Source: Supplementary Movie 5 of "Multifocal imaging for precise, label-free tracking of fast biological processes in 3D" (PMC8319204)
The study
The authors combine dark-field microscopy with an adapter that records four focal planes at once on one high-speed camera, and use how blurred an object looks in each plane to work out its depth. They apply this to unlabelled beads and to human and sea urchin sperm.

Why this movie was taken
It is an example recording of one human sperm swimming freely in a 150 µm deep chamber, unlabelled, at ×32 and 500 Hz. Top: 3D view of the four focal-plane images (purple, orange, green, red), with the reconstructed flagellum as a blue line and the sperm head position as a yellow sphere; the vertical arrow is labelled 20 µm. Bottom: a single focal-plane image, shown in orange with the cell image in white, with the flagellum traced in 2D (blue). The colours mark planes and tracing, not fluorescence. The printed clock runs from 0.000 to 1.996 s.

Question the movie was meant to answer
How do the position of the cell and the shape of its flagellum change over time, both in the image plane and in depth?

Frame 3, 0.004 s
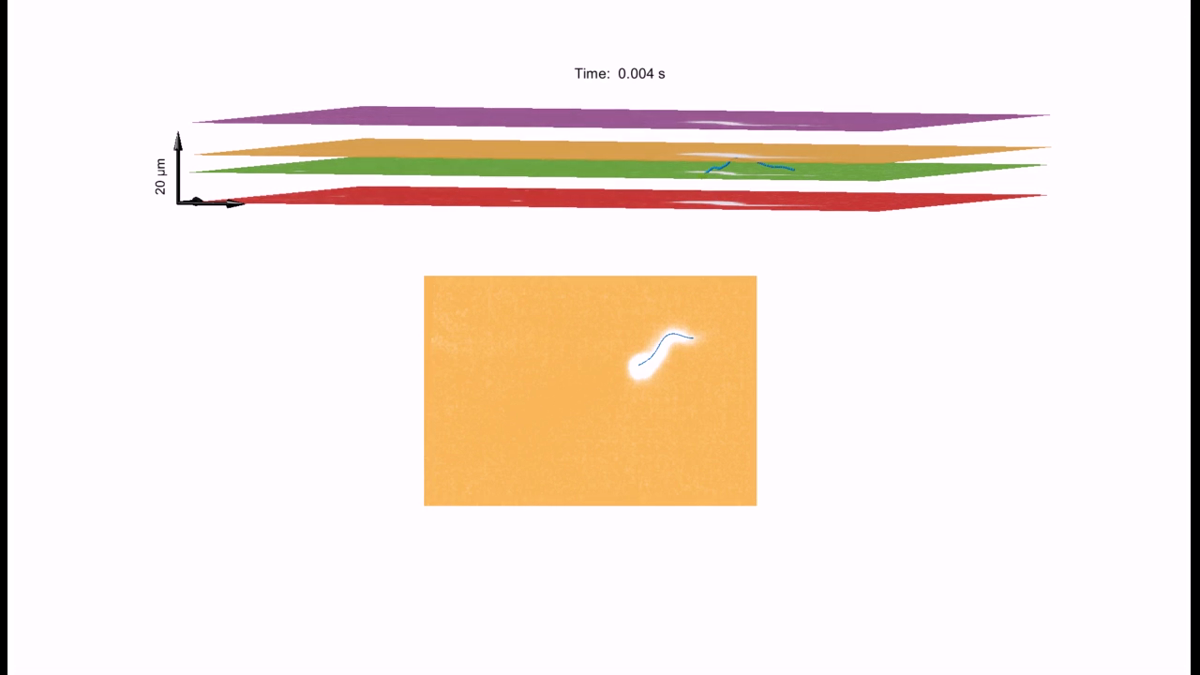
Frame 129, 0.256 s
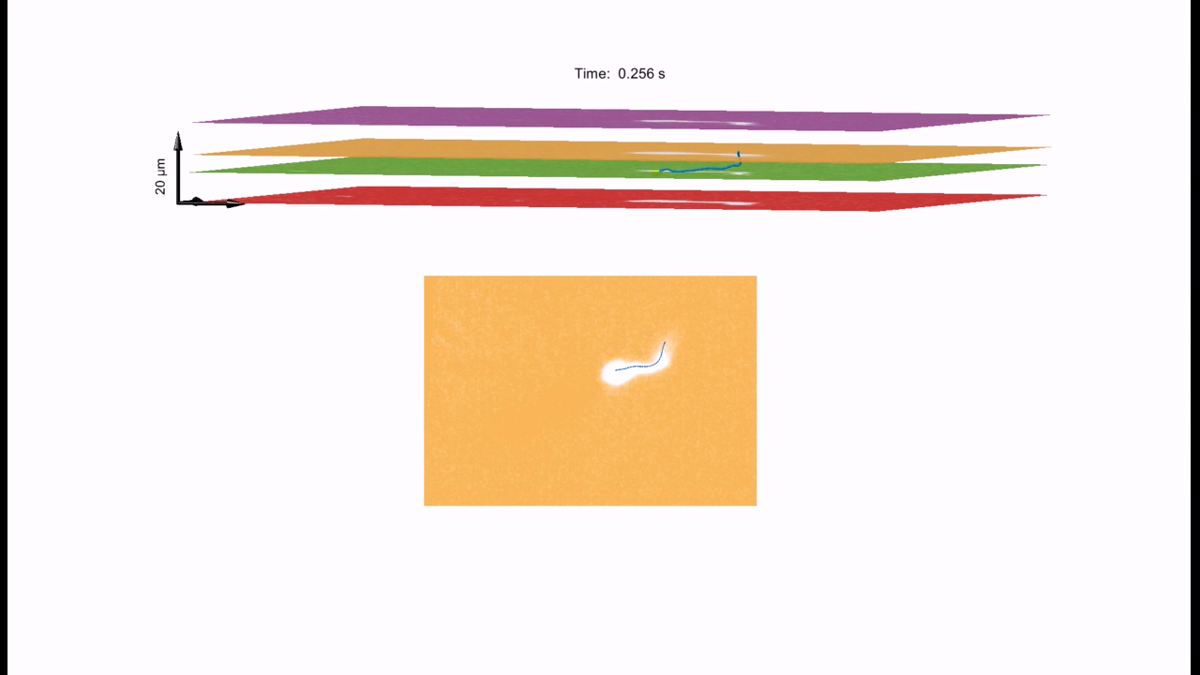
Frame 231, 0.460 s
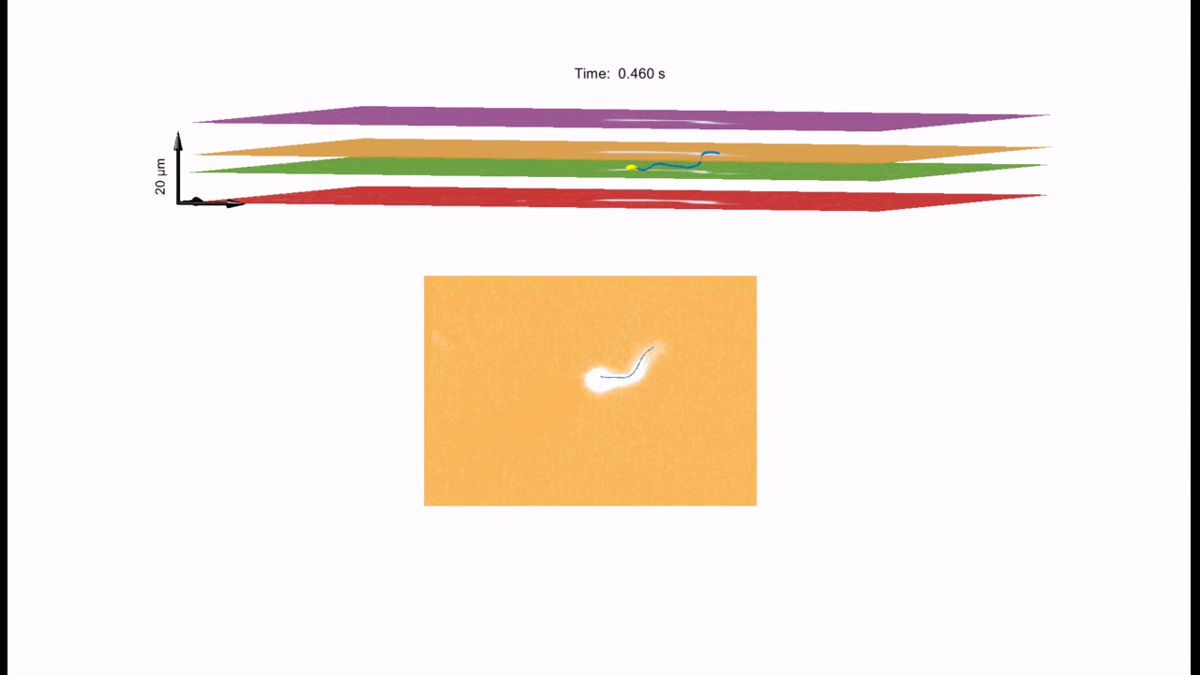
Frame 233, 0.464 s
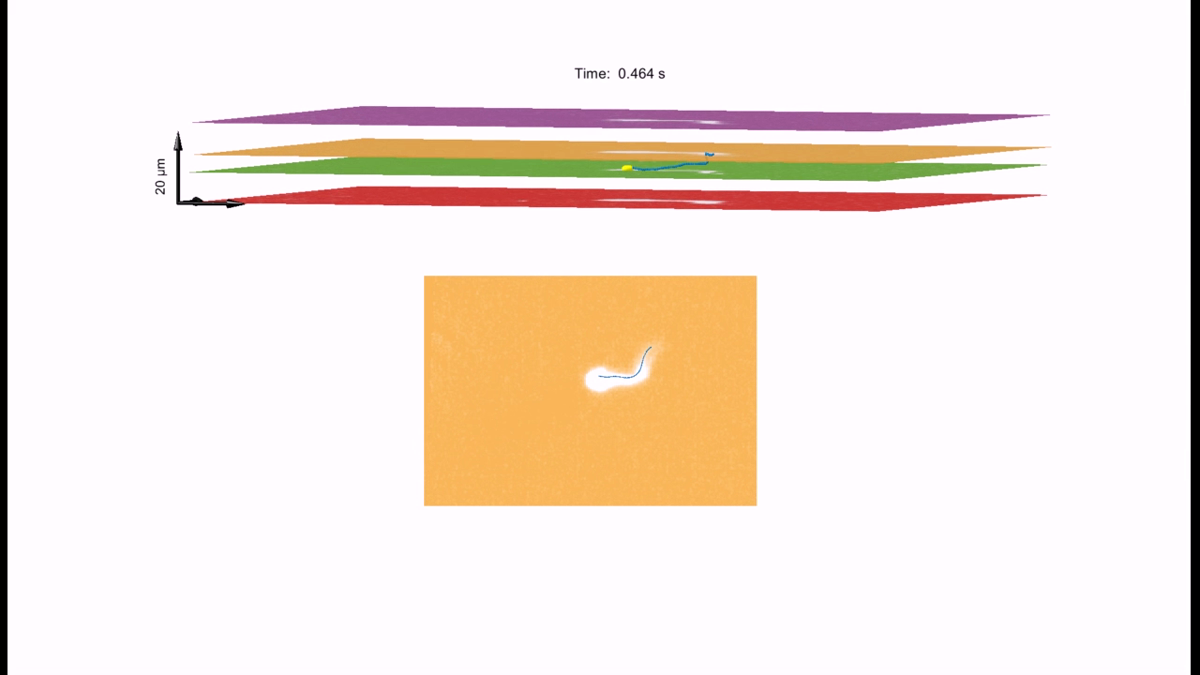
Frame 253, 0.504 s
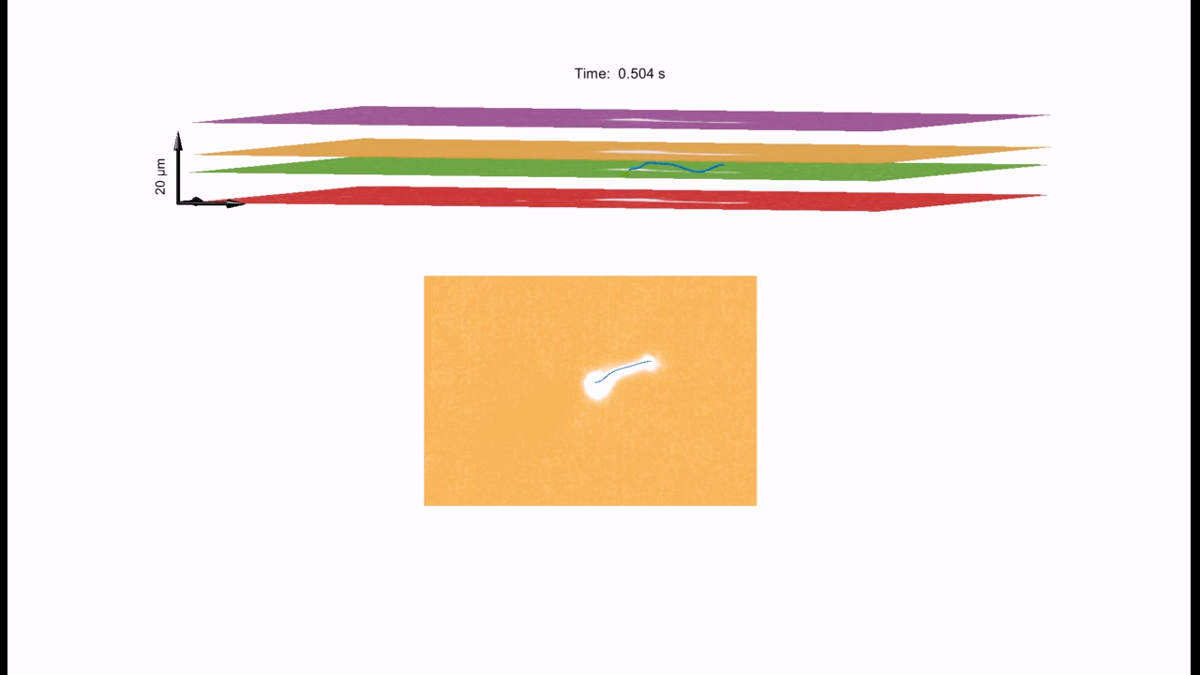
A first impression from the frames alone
Similar in-plane shapes carry different depth profiles late in the movie, so any roll-beat lock may slip. Seen: the mid-flagellar elbow at 0.460, 0.992 and 1.196 s comes with a distal depth rise of about 4 µm, whereas similar elbows at 1.312, 1.424, 1.536 and 1.652 s have low, nearly level profiles. The opposite in-plane bend has a depth arch at 0.004 and 0.112 s and a raised plateau at 0.624 s. It is almost flat at 1.256, 1.368, 1.480 and 1.588 s, and has a shallow trough at 1.824 and 1.936 s, although the bend lies farther distally in those last two. Inference: the bending plane slowly precesses relative to beat phase, or out-of-plane bending weakens. Exact locking at one roll per two beats would predict neither. The change begins near 1.2-1.3 s, around when the cycle lengthens.

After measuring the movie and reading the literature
One sperm's roll and beat slip unevenly
In one human sperm followed for two seconds, the same flat tail outline comes with a different depth profile later on, most likely because the cell rolls nearly, but not exactly, once every two tail beats, so the pattern drawn by the tail turns unevenly.

A rolling sperm sweeps its tail through a set of directions around the swimming axis. If it rolled exactly once per two beats, a tail point would retrace the same four-armed star, and a given flat outline would always come with the same depth profile. The first reader suspected that this lock slips.

Limits first. This is 1 of 1 cell over 2 s. No second cell was available, no surrogate test for slip was run, and two numerical attempts to check depth in Movie 6 failed.

I recovered the flat trace and depth for all decoded frames, including tail segments drawn faintly behind the translucent orange plane. The observation holds in essence. Frames with matching outline differ in depth by 0.8-0.9 um within the early or late part, but by 1.66 um between them. For one bend the reader is right in 9 of 9 named frames, from raised to flat to trough. For the other, 3 of 4 late elbows called low and level are hidden by the orange plane and are in fact raised. The change also starts well before 1.2 s.

The likeliest explanation, inferred, is an uneven slip between roll and beat. The signal has the two lines expected from a 19 Hz beat carried by a 9.7 Hz roll, falling to about 18 and 9 Hz. The ratio departs from two in 4 of 5 overlapping windows, in both directions, and is at lock in the last. The star turns forward, then back at about 0.75-1.0 s, forward again, then stalls. So the reader's steady precession is only partly supported. The sideways motion alone drifts too, so depth error is not a sufficient cause, though a waveform change could add to it. Movie 6, apparently the same cell redrawn, shows the authors' beat plane tilting progressively at matched bends (by eye).

Against this, the size of the drift differs severalfold between sideways and depth signals, early star coherence is low, and the roll rate is above the paper's 3.4 Hz median. Depth swing falls 42% at 20 um along the tail but 10% at 30 um, so weakening may contribute.

The paper plots the ingredients (Fig. 4b, Fig. 5, Supplementary Fig. 6, Movies 5 and 6) but I found no roll-to-beat phase or slip in what I read. Near-synchrony of roll and beat is known in mouse sperm. What is left as new is one measured example of that relation drifting in a free human sperm. Its cause is untested.

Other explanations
1. Out-of-plane bending weakens, or the waveform changes, without slip. z s.d. falls 42% at 20 um arc but 10% at 30 um, and y grows. Weakening alone does not turn an arch into a trough or reverse the tilt of the drawn beat plane. A waveform change could alter the y-only phase relation and was not separated from slip. About 20% as main cause; likely a contributor.

2. Field-dependent depth error, or the step in the depth calibration near 0-3 um (Fig. 3c). May sharpen the distal jumps. The y-only drift is free of depth, so this is not a sufficient cause. Movie 6 uses the same reconstruction and does not test it. About 10%.

3. Covering by the orange plane. Shown to cause 3 of 4 "level" late elbows; hidden segments were recovered for the shape-matched comparison, but their depth is less certain.

4. Exact one roll per two beats with jitter. Compatible with about 1.35-2 s (ratio 2.00-2.01); disfavoured earlier, but not formally rejected because no surrogate test was run.

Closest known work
Nearest: PMC4354980 (passages read). Mouse sperm roll in step with the beat; head-brightness peaks match the beat frequency and sidedness alternates, effectively one roll per two beats. Same: near lock. Differs: mouse, no depth; slow slip not reported in the passages read.

PMC8249298 (passages read). Human sperm in 3D roll one way at 7.8 +/- 2.7 turns/s; says rolling adds frequencies to the 2D projection, which may look aperiodic. Same mechanism and similar rate; no roll-beat phase drift in the passages read.

PMC11809349 (passages read). Simulations with "spinning star" paths and head precession; no measured slip of roll against beat in the passages read.

PMC6199306 (passages read): bovine 3D tracks and head spin; no roll-beat phase. PMC10729817 (passages read): human sperm rotate in one direction; phase not found.

PMC9790903, PMC6023239, PMC8387022: search results only, not opened.

Left as new: a time-resolved, uneven drift of roll against beat in one free human sperm, as a measured example.

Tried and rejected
First depth extraction locked onto white streaks and was discarded. First 2D tracing truncated the tip, replaced in a check. Movie 6 shadow-gap height failed (38% usable, correlation -0.25). Movie 6 regression recovers y (held-out R2 0.51-0.59) but not z (-0.11 to 0.14), and its best z lag was 5-7 frames, not 0. Movie 6 phase drift was ambiguous in sign. Demodulated phase has a glitch near 1.62 s and edge effects after 1.9 s. No frozen or repeated frames. The plane spacing drawn does not match Supplementary Table 3 at x32, so the drawn 20 um arrow was used. Not run: a surrogate test for slip.

